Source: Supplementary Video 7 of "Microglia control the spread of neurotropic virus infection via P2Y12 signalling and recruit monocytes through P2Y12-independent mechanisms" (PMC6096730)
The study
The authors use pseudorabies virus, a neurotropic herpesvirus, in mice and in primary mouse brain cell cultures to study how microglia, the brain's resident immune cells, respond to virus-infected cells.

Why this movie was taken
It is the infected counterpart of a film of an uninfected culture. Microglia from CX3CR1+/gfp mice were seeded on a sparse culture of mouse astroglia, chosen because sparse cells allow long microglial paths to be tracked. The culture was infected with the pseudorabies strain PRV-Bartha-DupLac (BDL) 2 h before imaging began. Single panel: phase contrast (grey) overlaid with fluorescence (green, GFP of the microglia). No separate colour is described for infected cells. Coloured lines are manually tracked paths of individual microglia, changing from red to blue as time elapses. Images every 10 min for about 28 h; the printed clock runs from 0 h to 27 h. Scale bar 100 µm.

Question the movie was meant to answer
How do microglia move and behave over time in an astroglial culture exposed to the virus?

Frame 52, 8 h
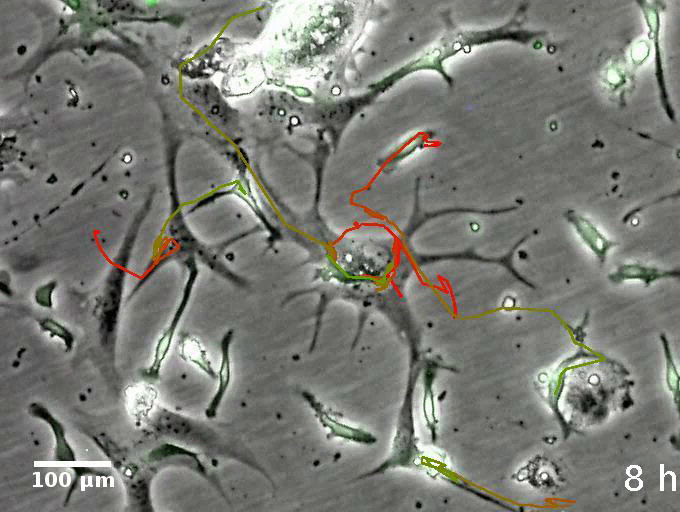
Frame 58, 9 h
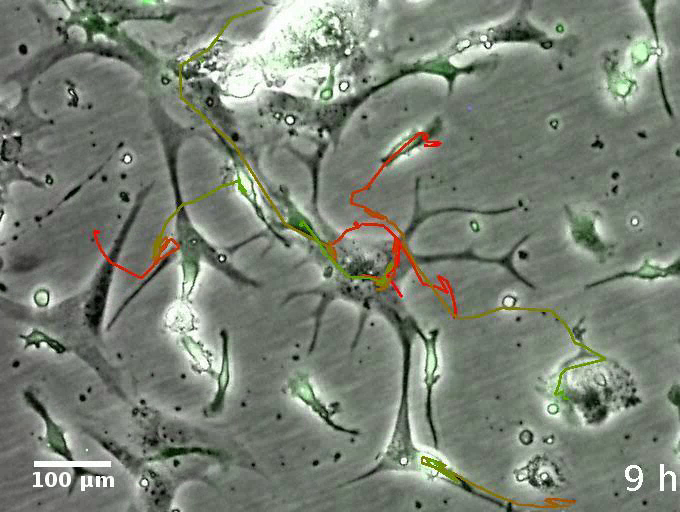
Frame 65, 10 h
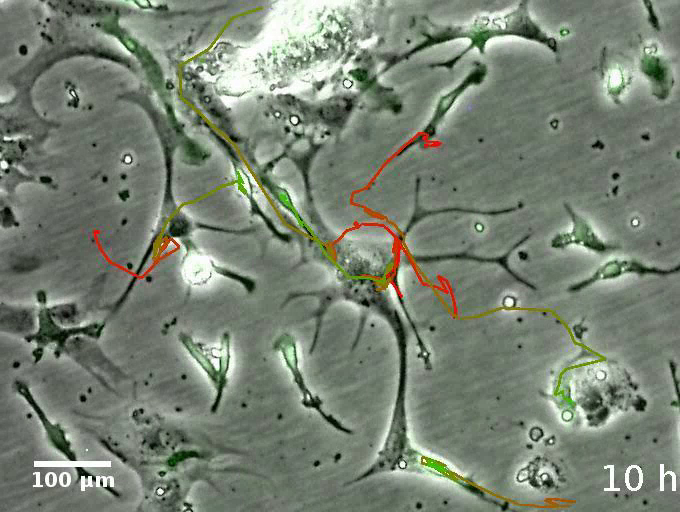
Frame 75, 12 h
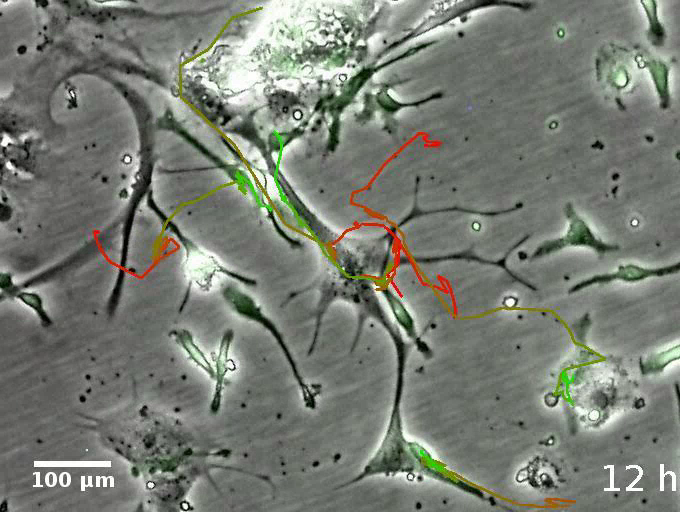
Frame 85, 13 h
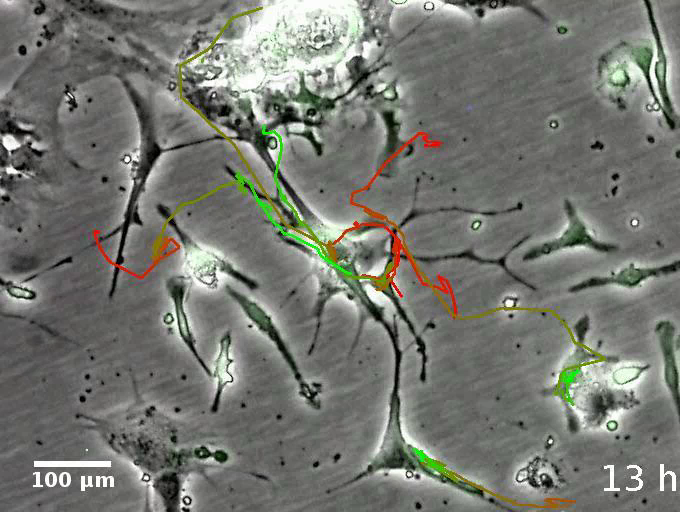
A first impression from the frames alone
A microglial cell captures and tows a rounded cell, holds it for about 7 h, takes it in, then migrates away. The microglia stretches to a rounded cell (about frame 52), hauls it about 115 µm to an astroglial host (58-65) and keeps it as a discrete body until about frame 101. The bright body shrinks as a granular GFP-positive sheet appears (105-106). By 134-144 that cell is packed with bright vesicles, and by 153-158 it has moved nearly 100 µm. Phagocytosis by microglia is well known. A long-range tow followed by hours of delay is less expected and suggests separate steps of tethering, transport and uptake. The delay could mean the cargo exposed 'eat-me' signals late, was too large to engulf quickly, or died only after capture.

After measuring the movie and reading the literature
Microglial cell tows a rounded cell
In one event in a virus-exposed culture, a microglial cell attached to a rounded, possibly dead cell, moved it about 160 micrometres in under two hours, stayed with the bright lump for about seven hours, and ended as a vesicle-filled cell that crawled away, although when or whether it swallowed the lump cannot be seen.

What could not be tested comes first. Nothing in this movie shows whether or when the rounded cell went inside the microglia: there is one focal plane, no membrane or pH dye and no death or viral marker. The claim 'held for seven hours, then taken in' is therefore not established.

What is seen is one event. A rounded bright body is present from frame 1. At frames 52-53 a microglia touches it, lets go of the astroglia behind, re-attaches and hauls it up. The body moves 157 µm in 80 minutes and 168 µm by frame 63, against a reader's estimate of 115 µm, while measured drift is two to four pixels. The bright body remains until about frame 103 and has mostly faded by frame 107. It had begun to shrink earlier and brightness partly rebounds near frame 115, so the end is not a clean step. A granular, vesicle-filled cell remains and crawls off. It is greener than an astroglial area, and a GFP-positive cell sits at the matching place in Fig. 3b. A direct test that the cargo lacked GFP failed its own positive control.

The mass is already central in the microglia by frames 65-67, so early enclosure and slow processing is my preferred reading, about 60%. Ragged material outside until frame 105 keeps delayed uptake open.

The behaviour is not the rule. Of three encounters examined in this movie, one shows the tow and hold; one microglia loses adjacent round bodies without a tow, and another stays at a large mass for about 20 hours without clear uptake. Of four other movies opened, one repeats carry and hold, over 60 µm, in a P2RX7-deficient microglia. I noticed no tow in sampled mock frames, but one field cannot show absence.

A viral cause is untested. The cargo was round at the start, and the towing cell shows no obvious PRV red in Fig. 3b, which low resolution or digestion could explain. How the microglia pulls, and any late 'eat-me' signal, are also untested.

The paper shows this field and reports phagocytosis, but not the tow or hold in the passages read. The nearest known result I opened is cultured astrocytes dragging dead cells to their body before engulfing them. Fish microglia retrieve cargo along short branches and stay about four hours after quick engulfment. What is left is distance, in one microglia: a new case of a known kind.

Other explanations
1. Uptake truly delayed until frames 103-108 (about 25%). For: ragged edge outside, fragments. Against: central mass by frames 65-67. Phase contrast cannot decide.
2. Cargo lyses or breaks up outside and is partly eaten or lost (about 10%). For: fragments at frames 104-111. Against: no large remnant.
3. Final vesicular cell is the cargo re-spread (about 4%). Against: visual continuity of the microglia's processes and a GFP-positive cell at the matching place in Fig. 3b (matched by layout). The cargo-green measurement cannot exclude it.
4. Drift, focus or splice (<1%): drift 2-4 px against a 128 px tow.
Separate question, cause: virus-specific targeting is untested. The cargo was round at frame 1, which is compatible with preparation debris. The matching cell in Fig. 3b has no obvious PRV red at low resolution; digestion or poor resolution could also explain that.

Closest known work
Nearest opened: PMC3312890 (passages). Cultured astrocytes attach processes to dead cells, drag them to the cell body and engulf them; ingested material appears stored. Differs: astrocytes, scratch injury, no virus. What is left as new: a microglia doing this over about 160 µm, in 1 event.
PMC9674339 (passages): zebrafish microglia form phagosomes at branch tips averaging 20 µm long and carry them to the soma; uptake precedes transport, shorter distance.
PMC4553390 (passages): engulfment about 27 min, departure after about 251 min (n = 4), debris carried away; no long tow.
PMC3398896 (passages): dye of a surrounded injured neuron disappears within one 20-min step; no tow.
PMC6096730 (source): same film, phagocytosis reported, tow and hold not in passages read.
PMC7262594 and PMC10820749: search listing only, not opened.

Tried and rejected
- Bright-spot count as vesicle measure: stayed about 35-65, did not follow visible vesicles.
- Cargo-green test: positive control failed in 3 of 6 frames and cargo is near saturation; treated as uninformative.
- Central-astroglia green in a check: contaminated by drawn tracks; replaced.
- Two Video 11 trackers failed; the third followed the cargo.
- Two other encounters in the main movie as repeats: one local, without tow; one long contact without clear uptake.
- Searches for long microglial towing or delayed uptake found nothing closer; limited to title and abstract words.

